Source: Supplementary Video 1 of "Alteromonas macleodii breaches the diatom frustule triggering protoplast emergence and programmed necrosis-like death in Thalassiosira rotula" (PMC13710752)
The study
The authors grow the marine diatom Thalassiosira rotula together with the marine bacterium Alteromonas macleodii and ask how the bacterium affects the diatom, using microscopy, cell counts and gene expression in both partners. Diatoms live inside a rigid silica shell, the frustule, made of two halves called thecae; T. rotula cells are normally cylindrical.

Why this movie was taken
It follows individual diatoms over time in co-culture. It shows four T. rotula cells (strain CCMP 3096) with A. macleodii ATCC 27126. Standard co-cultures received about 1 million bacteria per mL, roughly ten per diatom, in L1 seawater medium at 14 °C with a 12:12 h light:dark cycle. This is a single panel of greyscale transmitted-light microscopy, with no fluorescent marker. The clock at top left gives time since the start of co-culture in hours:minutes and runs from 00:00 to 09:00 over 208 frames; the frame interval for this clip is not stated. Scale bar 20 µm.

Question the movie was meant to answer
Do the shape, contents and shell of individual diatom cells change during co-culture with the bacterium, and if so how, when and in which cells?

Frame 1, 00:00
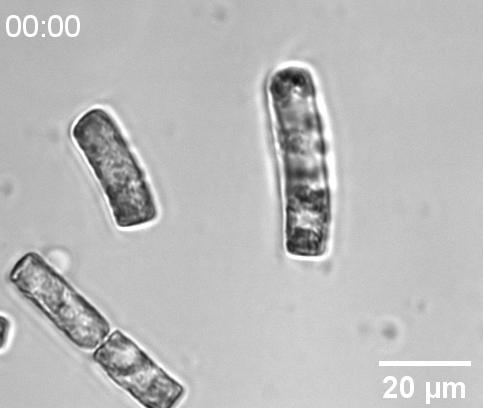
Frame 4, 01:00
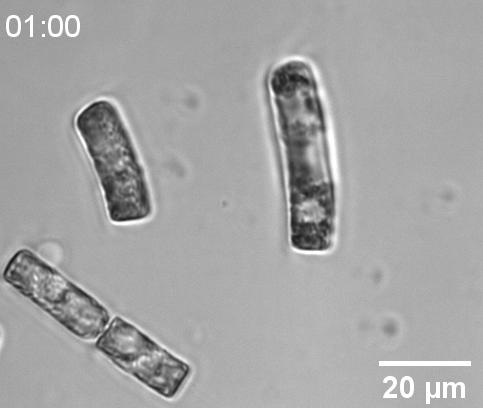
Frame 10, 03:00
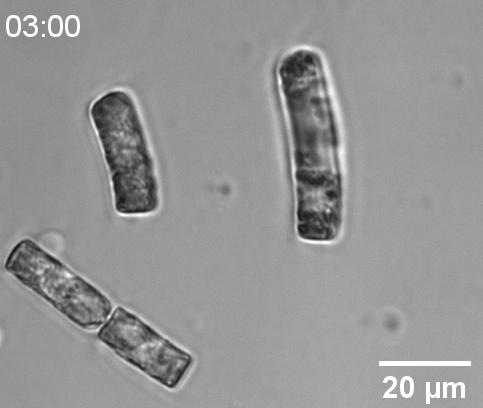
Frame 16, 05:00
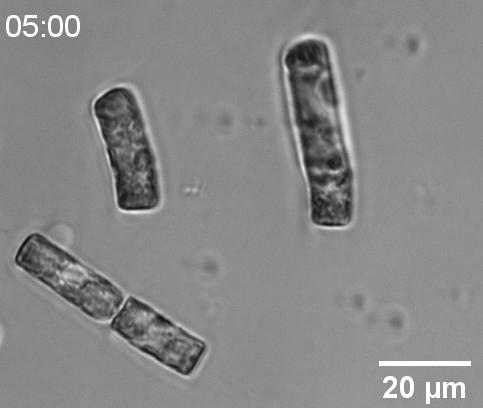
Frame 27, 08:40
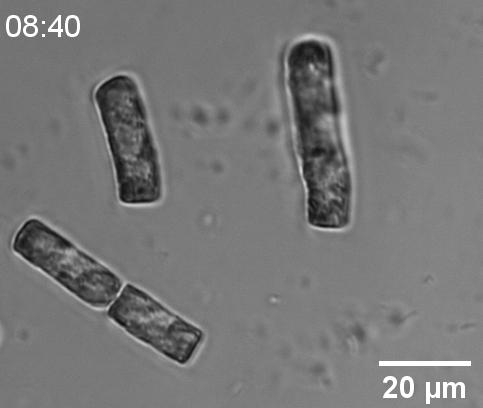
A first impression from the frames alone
No cell divides; one stretches by about a quarter before its shell opens. Seen: none of the four divides in 21-34 h inside its shell. The solitary cell lengthens from about 26 to 33 µm at nearly constant width and then kinks at mid-length; the longest, already about 42 µm, neither lengthens nor divides. All four are much longer than wide. Known: diatoms lengthen by adding or sliding girdle bands before dividing, and bacteria can arrest the algal cell cycle. Inference: the cells may be held before cytokinesis while turgor or continuing girdle growth pulls the thecae apart, so the overlap fails. Escape would then be a consequence of blocked division rather than of direct shell attack.

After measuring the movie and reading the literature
Undivided diatoms: some lengthen before leaving their shells
None of eight filmed diatoms divides while bacteria are present and two clearly lengthen (by 22% and 8%) before their shells open, but others open having lengthened little, so stretching is not shown to cause the escape and may be ordinary growth.

A diatom lengthens where its two shell halves overlap, the girdle, usually before dividing (established knowledge). The first reader saw four Thalassiosira rotula cells fail to divide with Alteromonas, saw one stretch, and proposed that blocked division plus stretching makes the shell fail.

What could not be tested comes first. No bacteria-free movie is available and the film has no DNA or silica stain. The cause of non-division, the nature of the lengthening and its role in escape are therefore inferred.

The observation holds. None of four cells divides here, nor four in Video 2. The solitary cell stays at 27.1 um for about five hours, then lengthens linearly at 0.34 um/h to 33.0 um, +22% at nearly constant width, and kinks. A wall mark keeps its distance from the lower end while the remainder grows, so the growth is local. The longest cell shows no projected gain up to 20 h, but part of it leaves focus. The chain pair is flat to about 14 h, then gains up to 7%, partly while bending. In Video 2 the longest cell gains 8% from 11 h at 0.32 um/h; two others change by 0-5% depending on method; the fourth has no steady trend. Clear lengthening is thus 2 of 8 cells.

The causal step is not shown. The lower chain cell opens first after only about 4% growth, while the solitary cell stretches 22% and opens later. One undivided cell stays enclosed for 69 h, so non-division is not sufficient. Other results favour the first reader: no escaping cell is convincingly free of lengthening, two growth onsets come only hours before opening, and the one cell that stays enclosed is not steadily lengthening. The paper places commitment within 9 h; the solitary cell had by then gained about 1.4 um, so the order cannot be settled. I favour stopped division with continued axial growth in some cells and separately timed opening, at about 55%.

The paper reports cessation of division and lower cyclin expression; its rebuttal says controls divided, without an available control movie. Searches of its text found no report of lengthening. The nearest opened paper, PMC9666458, shows Croceibacter exudates disrupting the T. pseudonana cell cycle, with enlarged, elongated cells and a proposed wall destabilisation. What remains new is a length curve for two cells before shell escape. Axenic cells filmed in the same plate would show whether that growth is normal.

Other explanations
1. First reader's chain: blocked division plus growth or turgor thins the overlap and causes escape. About 20%. For: lengthening precedes opening in the solitary cell, the chain pair and the Video 2 longest cell; the single non-escaper does not steadily lengthen. Against: amount of stretch (about 4% to 22%) does not order the opening times, the least stretched measured cell opening first; an undivided cell stays enclosed for 69 h, so non-division alone is not sufficient.
2. Late softening of girdle or overlap lets pressure extend the shell just before release. About 20%. For: onsets at 11-14 h in the chain pair and Video 2 longest cell. Against: the solitary cell starts at 5.3 h and is linear for about 17 h.
3. Tilt, focus or fading-light artefact. Under 5% for the solitary cell (sharp ends, constant width, fixed wall mark); a real concern for the Video 1 longest cell and for 0-5% changes in Video 2.
4. Chamber or light stress, not bacteria, stops division. Not testable here: the rebuttal says control cultures divided but cites movies whose published captions are both co-culture. Clips were also chosen to show escape, so dividing cells may be under-represented.

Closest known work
PMC9666458 (opened by passages), nearest: Croceibacter atlanticus exudates disrupt the cell cycle of Thalassiosira pseudonana; undivided cells become enlarged/'elongated', girdle-localised protein genes fall and wall destabilisation is proposed to allow enlargement. Same: bacterium-linked block of division with continued enlargement. Differs: exudate, cell-cycle flow cytometry with control, no single-cell length curves or shell escape in the passages read.
PMC13710752 (source, opened): same non-division and midpoint bending; no length measurement found.
PMC10653928, PMC13059764 (openings only, not opened): Alteromonas harming T. pseudonana.
Left as new: single-cell length curves, clear in 2 of 8 cells, before shell escape in T. rotula.

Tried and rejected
Sphere fits to test protoplast swelling gave inconsistent radii, often locking onto chloroplasts, so no volume or turgor claim. Threshold lengths in Video 2 failed. Dark-rim tracking replaced them but disagrees with mask lengths for the left cell (27.3 to 27.8 um against 30.6 to 32.2 um), and the small cell jumps between about 22.3 and 24.3 um. Mask lengths give that small cell 25.4 to 27.3 um and back to about 25.7 um. Upper chain cell after 21 h was only measurable in single frames (27.9 um at frame 70, 26.1 um at frame 82), so no trend is claimed.

